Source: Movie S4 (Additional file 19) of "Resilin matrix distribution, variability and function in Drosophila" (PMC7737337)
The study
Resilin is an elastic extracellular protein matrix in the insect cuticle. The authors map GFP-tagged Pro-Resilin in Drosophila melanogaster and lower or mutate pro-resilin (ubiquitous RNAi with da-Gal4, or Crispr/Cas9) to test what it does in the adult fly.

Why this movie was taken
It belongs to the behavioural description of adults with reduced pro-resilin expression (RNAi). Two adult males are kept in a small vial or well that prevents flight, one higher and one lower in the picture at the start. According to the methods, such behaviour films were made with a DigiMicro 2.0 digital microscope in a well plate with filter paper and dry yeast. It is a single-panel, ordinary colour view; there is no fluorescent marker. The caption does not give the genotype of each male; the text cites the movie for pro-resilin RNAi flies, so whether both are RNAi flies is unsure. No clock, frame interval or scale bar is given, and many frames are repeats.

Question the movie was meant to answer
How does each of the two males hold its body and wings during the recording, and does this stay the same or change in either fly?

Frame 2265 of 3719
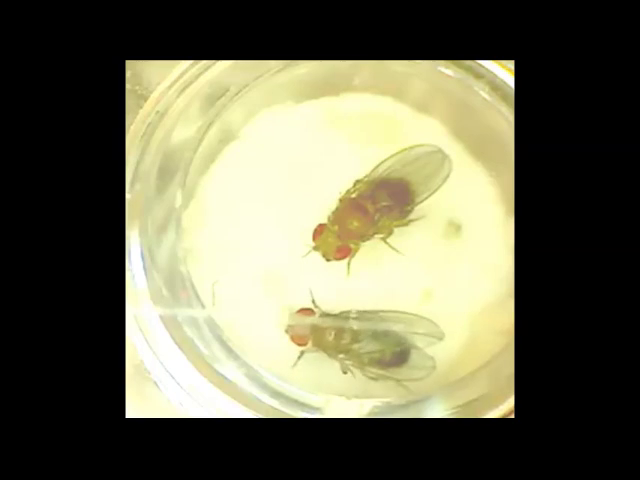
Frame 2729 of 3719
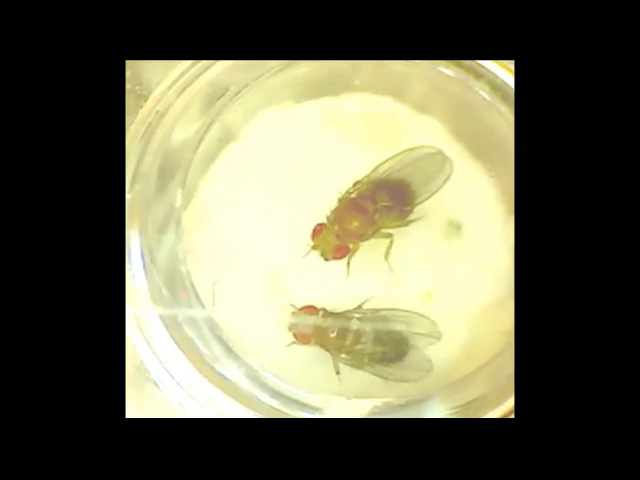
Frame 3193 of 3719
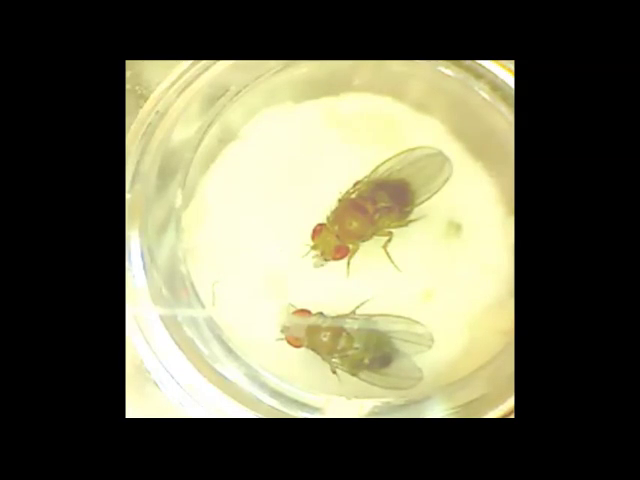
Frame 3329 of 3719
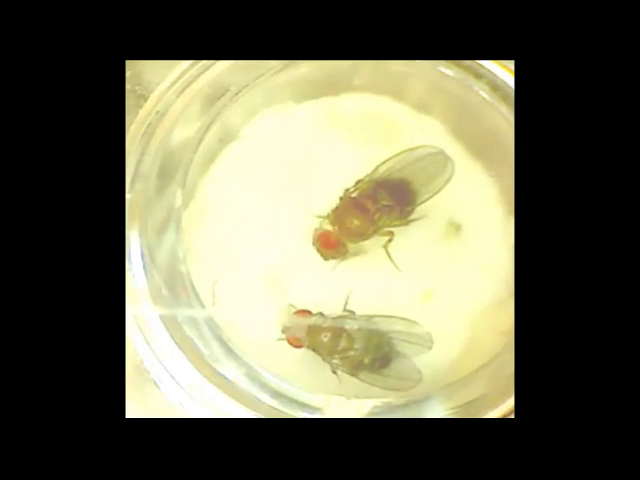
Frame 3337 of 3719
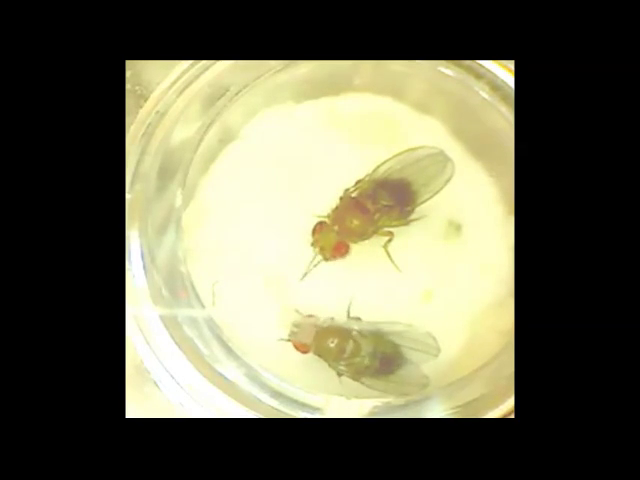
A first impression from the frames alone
A parted-wing V becomes a lasting rest posture in a male that earlier kept its wings folded back. Seen: the lower male's wings cover the abdomen in frames 1-637 and 801-1273. From about 2265 to 3337 they form a V with the dark abdomen tip between them, including long still stretches (3076-3288) with middle legs planted and no hind leg visibly holding a wing. The V survives steps and body roll. Known: loss of Pro-Resilin gives a held-down wing posture. Inference: the change within one fly suggests a fold that can be lost after disturbance (weak latching or hysteresis), or tonic steering-muscle drive. A permanently set developmental posture fits less well. Genotype is not stated.

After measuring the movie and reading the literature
A fly's wings come to rest spread apart
In one recording, one male fruit fly goes from resting with nearly folded wings to resting with parted wings, while its neighbour refolds its wings after grooming; the authors' own caption says the movie was made to show this.

A fruit fly at rest lays its wings over its back. Flies short of Pro-Resilin, the elastic protein of the wing hinge, let the wings fall sideways, which the authors call held-down wing (hdw). The question was whether the lower male really changes from one posture to the other, and why. Genotype, passive wing return, muscle activity, side view and real time cannot be tested here, so the cause stays open.

The change is real in 1 of 1 lower male. I read both wing tips and a thorax spot from enlarged frames. The angle between tips is 7-9 degrees in six frames from 1 to 1296 and 16-21 degrees in seven frames from 2276 to 3256, with a reading error near 1.5 degrees. From about 2884 to 3320 the fly is almost still and no leg is seen on a wing in the sampled frames. So this is a held posture. The first reader's dates need widening: parting is hinted at from 1345-1422, clear by 1891-2052, and still present, though narrower, at 3690.

Some results go against a simple story. The wings overlap again around 1562-1604, and a leg-like shape lies on the wing edge at 1618-1688, so early spreads may be grooming. Body roll was not measured. The wild-type male in movie S5 also shows parted wings while courting, then looks folded later, so only the lasting V at rest is informative. An automatic measurement failed.

The upper male is the best control: it sweeps its wings fully aside at 1268 and 1338, and they overlap at 1380 and in five later frames. Focused wild-type flies in S7 rest folded. Parted wings are clear in 2 of 3 Pro-Resilin-depleted movies (S6, S9) and weaker in S8. The within-fly change was found in 0 of 5 other movies.

The source paper already reports the finding. The caption reads 'Manifestation of the hdw phenotype' and says the lower male shows it 'after some minutes'; the text reports posture failure within one day after eclosion and suggests fatigue. Fig. 7 shows the same V. Figure S6 shows a changed hinge in a mutant, and Figure S7 a fly said to be rescued. The group's Drosophila suzukii paper repeats the phenotype.

What is left is a rough angle series and the timing beside grooming in one fly. A weak latch, fatigue, or muscle drive would all fit. The observation stands; the finding is the one the movie was published to show.

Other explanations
1. Ordinary grooming or arousal spreading in a normal fly, about 8%. For: onset is in grooming, a leg-like shape lies on the wing edge at 1618-1688, and the wild-type S5 male shows a V at 549-649. Against: the later V lasts through a still stretch of over 400 file frames, and the neighbour refolds.
2. Apparent V from body roll against the wall, about 3% as the whole cause. For: roll was not measured and the fly is tilted at 1807. Against: the V persists across several poses with both wings seen from above.
3. Wings held apart by a leg or the wall in the still stretch, about 1%. Against: no leg on a wing in the sampled frames 2948-3319, and the upper wing is clear of the wall. A leg hidden below is not excluded without a side view.
4. Tonic steering-muscle drive rather than passive hinge failure: a mechanism within the main reading, untested.
5. Repeated frames affect duration only, not posture.

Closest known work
PMC7737337 (source, opened): the same movie, fly and event, stated in the caption. Left over: a rough angle series and the timing beside grooming, from one fly.
PMC9539844 (Resilin in Drosophila suzukii, opened): the same hdw posture in flightless pro-resilin mutants; in the passages read it is a mutant phenotype with no onset filmed.
PMC10183093 (tilt mutant, abstract only, not opened): wings held at a wider angle, another mutation.

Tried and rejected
Automatic background subtraction with notch area gave no values and outlines that leaked beyond the wings. Movie S6 was checked for a second onset: its flies already have parted wings early on, so no clean transition could be claimed. S8 and S9 give no focused before-and-after view of one fly. The S5 male as a clean 'always refolds' control was rejected after enlargement showed a V at 549-649. The dip at 1576 was first put down to roll; a check shows the wings overlapping with little change in thorax pose, so roll alone is a weak explanation. The 2264-3337 limits were rejected as too narrow.

